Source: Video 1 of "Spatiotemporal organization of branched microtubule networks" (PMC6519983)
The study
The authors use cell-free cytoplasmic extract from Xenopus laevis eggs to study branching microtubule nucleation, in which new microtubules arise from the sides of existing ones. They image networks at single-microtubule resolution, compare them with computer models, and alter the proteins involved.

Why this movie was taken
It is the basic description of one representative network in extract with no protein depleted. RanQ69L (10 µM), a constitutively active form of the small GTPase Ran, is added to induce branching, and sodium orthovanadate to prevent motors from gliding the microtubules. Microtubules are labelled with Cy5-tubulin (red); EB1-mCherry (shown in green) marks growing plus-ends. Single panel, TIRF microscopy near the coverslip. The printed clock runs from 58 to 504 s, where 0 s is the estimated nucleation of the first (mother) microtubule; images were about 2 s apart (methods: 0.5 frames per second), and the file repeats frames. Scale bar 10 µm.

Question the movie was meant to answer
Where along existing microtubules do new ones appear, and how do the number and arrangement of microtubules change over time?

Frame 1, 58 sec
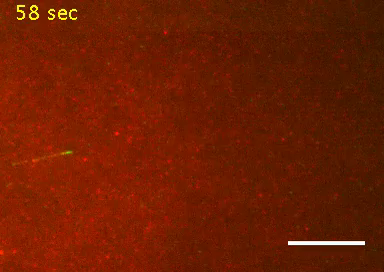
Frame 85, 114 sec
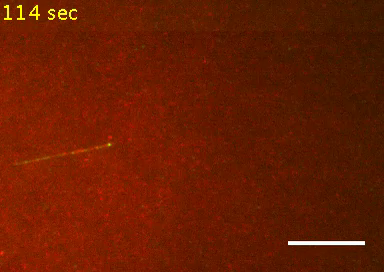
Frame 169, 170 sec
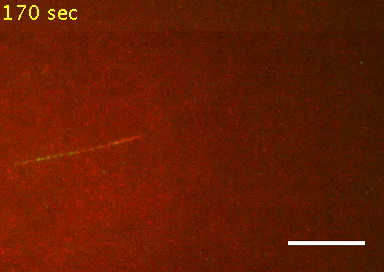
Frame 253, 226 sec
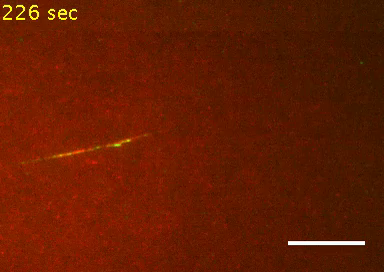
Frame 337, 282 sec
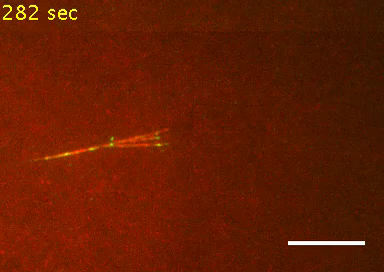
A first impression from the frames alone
EB1 on the shaft becomes richer on the older half of the mother than on the newer lattice, before branching starts. Seen: from about 134 to 196 s the older half of the shaft carries more EB1 relative to tubulin. The last several micrometres behind the tip are mostly tubulin signal, especially at 160-184 s when the tip comet is weak or gone. Known: EB1 prefers the newest, GTP-like lattice, so enrichment on the oldest lattice is the reverse of the usual pattern. Inference: old lattice may acquire EB1 sites through repair islands of fresh tubulin, through EB1 bound to loading branching factors, or through very short daughters not yet growing. It could be an unplanned readout of lattice becoming ready to branch during the lag.

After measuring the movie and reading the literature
Old microtubule looks EB1-rich because tubulin signal fades
The older half of the first microtubule looks rich in the tip protein EB1 largely because its tubulin signal fades with time, probably by bleaching, while EB1 at each spot shows no consistent build-up with age (up in 1 of 5 filaments).

Missing tests first: laser dose was not varied, there is no flat field or raw data, and no movie without RanQ69L was measured, so the cause below is inferred.

The first reader saw correctly that the older half of the single mother microtubule is greener before branching. At 150-165 s EB1 is about 16-18 at px 35-80 and about 9-10 at px 95-125; tubulin is 1-9 against 5-22. Off-track EB1 is near zero. The EB1/tubulin ratio is higher on the older third in 4 of 5 mothers measured in Videos 1, 5 and 8; the control mother is reversed.

A ratio can rise because EB1 is gained or because tubulin signal is lost. Following fixed lattice positions after the tip had passed, tubulin falls by 27-55% of its mean per 60 s in 5 of 5 mothers, while soluble background falls by 0-4%. EB1 is flat in three, up 13% with TPX2 reduced and down 20% in control. A rise of about 10% per minute at px 40-80 in Video 1 is not excluded. So old lattice does not generally collect EB1; it loses tubulin signal.

Photobleaching is the simplest reason: tubulin stays in the lattice through every exposure, and the authors avoided time-lapse for tubulin measurements for this reason. Three results do not fit bleaching alone. Px 110-125 hardly fades over 70 s. At matched age, tubulin is already lower on the older third in 3 of 5 mothers, strongly in Video 1 (5.1 against 17.0). And the control's ratio is reversed. Position, through illumination, depth or labelling, must add to age.

If EB1 marked readiness to branch through TPX2, they should rise together. In Video 8, one filament, TPX2 rises 63% per 60 s with EB1 flat, and the two are anticorrelated along it. Augmin and gamma-tubulin could not be tested. Growing daughters are unlikely before about 190 s, when moving comets first appear.

One residue remains: absolute EB1 in Video 1 is about 1.8 times higher at px 35-80, and higher at matched age (16.1 against 11.6), yet low again on the very oldest lattice. This follows position more than age, occurs at this size in 1 of 5 mothers, and may be uneven illumination or local lattice differences.

The source shows TPX2 on old lattice and, without comment, the same colour gradient in Fig 4D. The nearest other opened paper has EB1 at enzyme-made repair sites. Seven figure files remained unopened. Verdict: observation confirmed; interpretation not supported; mainly an imaging artefact.

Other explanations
1. EB1 sites gained with lattice age (repair islands, readiness to branch): 0.07. For: TPX2-depleted +13% (7 to 24); Video 1 px 40-80 about +10%/min. Against: flat in 3 of 5, falling in 1 of 5. A small rise within the wide CIs is not excluded.
2. EB1 recruited by loading branching factors: 0.03. Against: Video 8, one filament, TPX2 +63%/60 s while EB1 -2% (-9 to 8); along-lattice r = -0.64 and -0.61. Augmin and gamma-tubulin untested; in the paper's images neither is visible on individual early filaments.
3. Very short daughters: 0.03 before 185 s. Against: moving shaft comets appear only from about 190 s and tubulin is falling. For: a static EB1 spot near px 60 at about 88-150 s is unexplained.
4. Uneven illumination or TIRF depth: a contributor, about 0.4 for the absolute EB1 step in Video 1. For: EB1 background falls 34 to 30 with unknown black offset; tubulin also differs by position at matched age. Against: comet medians 44, 87, 71, 42, 60 from px 76 to 126 show no steady fall, but they also follow growth rate.
5. Second filament over px 35-80: not excluded; predicts more tubulin, and less is seen.

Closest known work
Nearest opened: PMC6519983 (source, passages). Same: old lattice is special for TPX2 and branching, and tubulin bleaching is acknowledged. Differs: no shaft EB1 against age in passages read. What is left as new is only a five-filament check that shaft EB1 does not consistently follow age.
PMC13229199 (opened, passages): EB1 binds GTP-tubulin repair sites made by spastin; discrete islands, needs the enzyme; control cells show EB1 only at ends.
PMC6959270 (opened, passages): similar extract assay with TPX2, Cy5-tubulin, mCherry-EB1; TPX2 binds the first filament; passages returned report no EB1 enrichment on old lattice.
PMC10883673, PMC6742484 (abstracts only): EB1 favours open or edge sites.
Five searches returned no report of EB1 rising with lattice age before branching.

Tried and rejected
EB1 gain with age: rejected as a general rule (1 of 5 up, 3 flat, 1 down). Augmin-depleted mother A was dropped because the track missed part of the filament, so five mothers were measured, not all visible ones. Not run: laser-dose or dark-interval bleaching test, no-Ran control, flat-field correction, bleed-through check, raw data. Px 125-138 in Video 1 has a stuck red spot before the tip arrives, so its tubulin is unreliable. Repeated frames were removed. Bleaching per exposure was not compared because cameras differ. Values are from compressed, display-scaled video with unknown black offset; ratios across positions are rough.

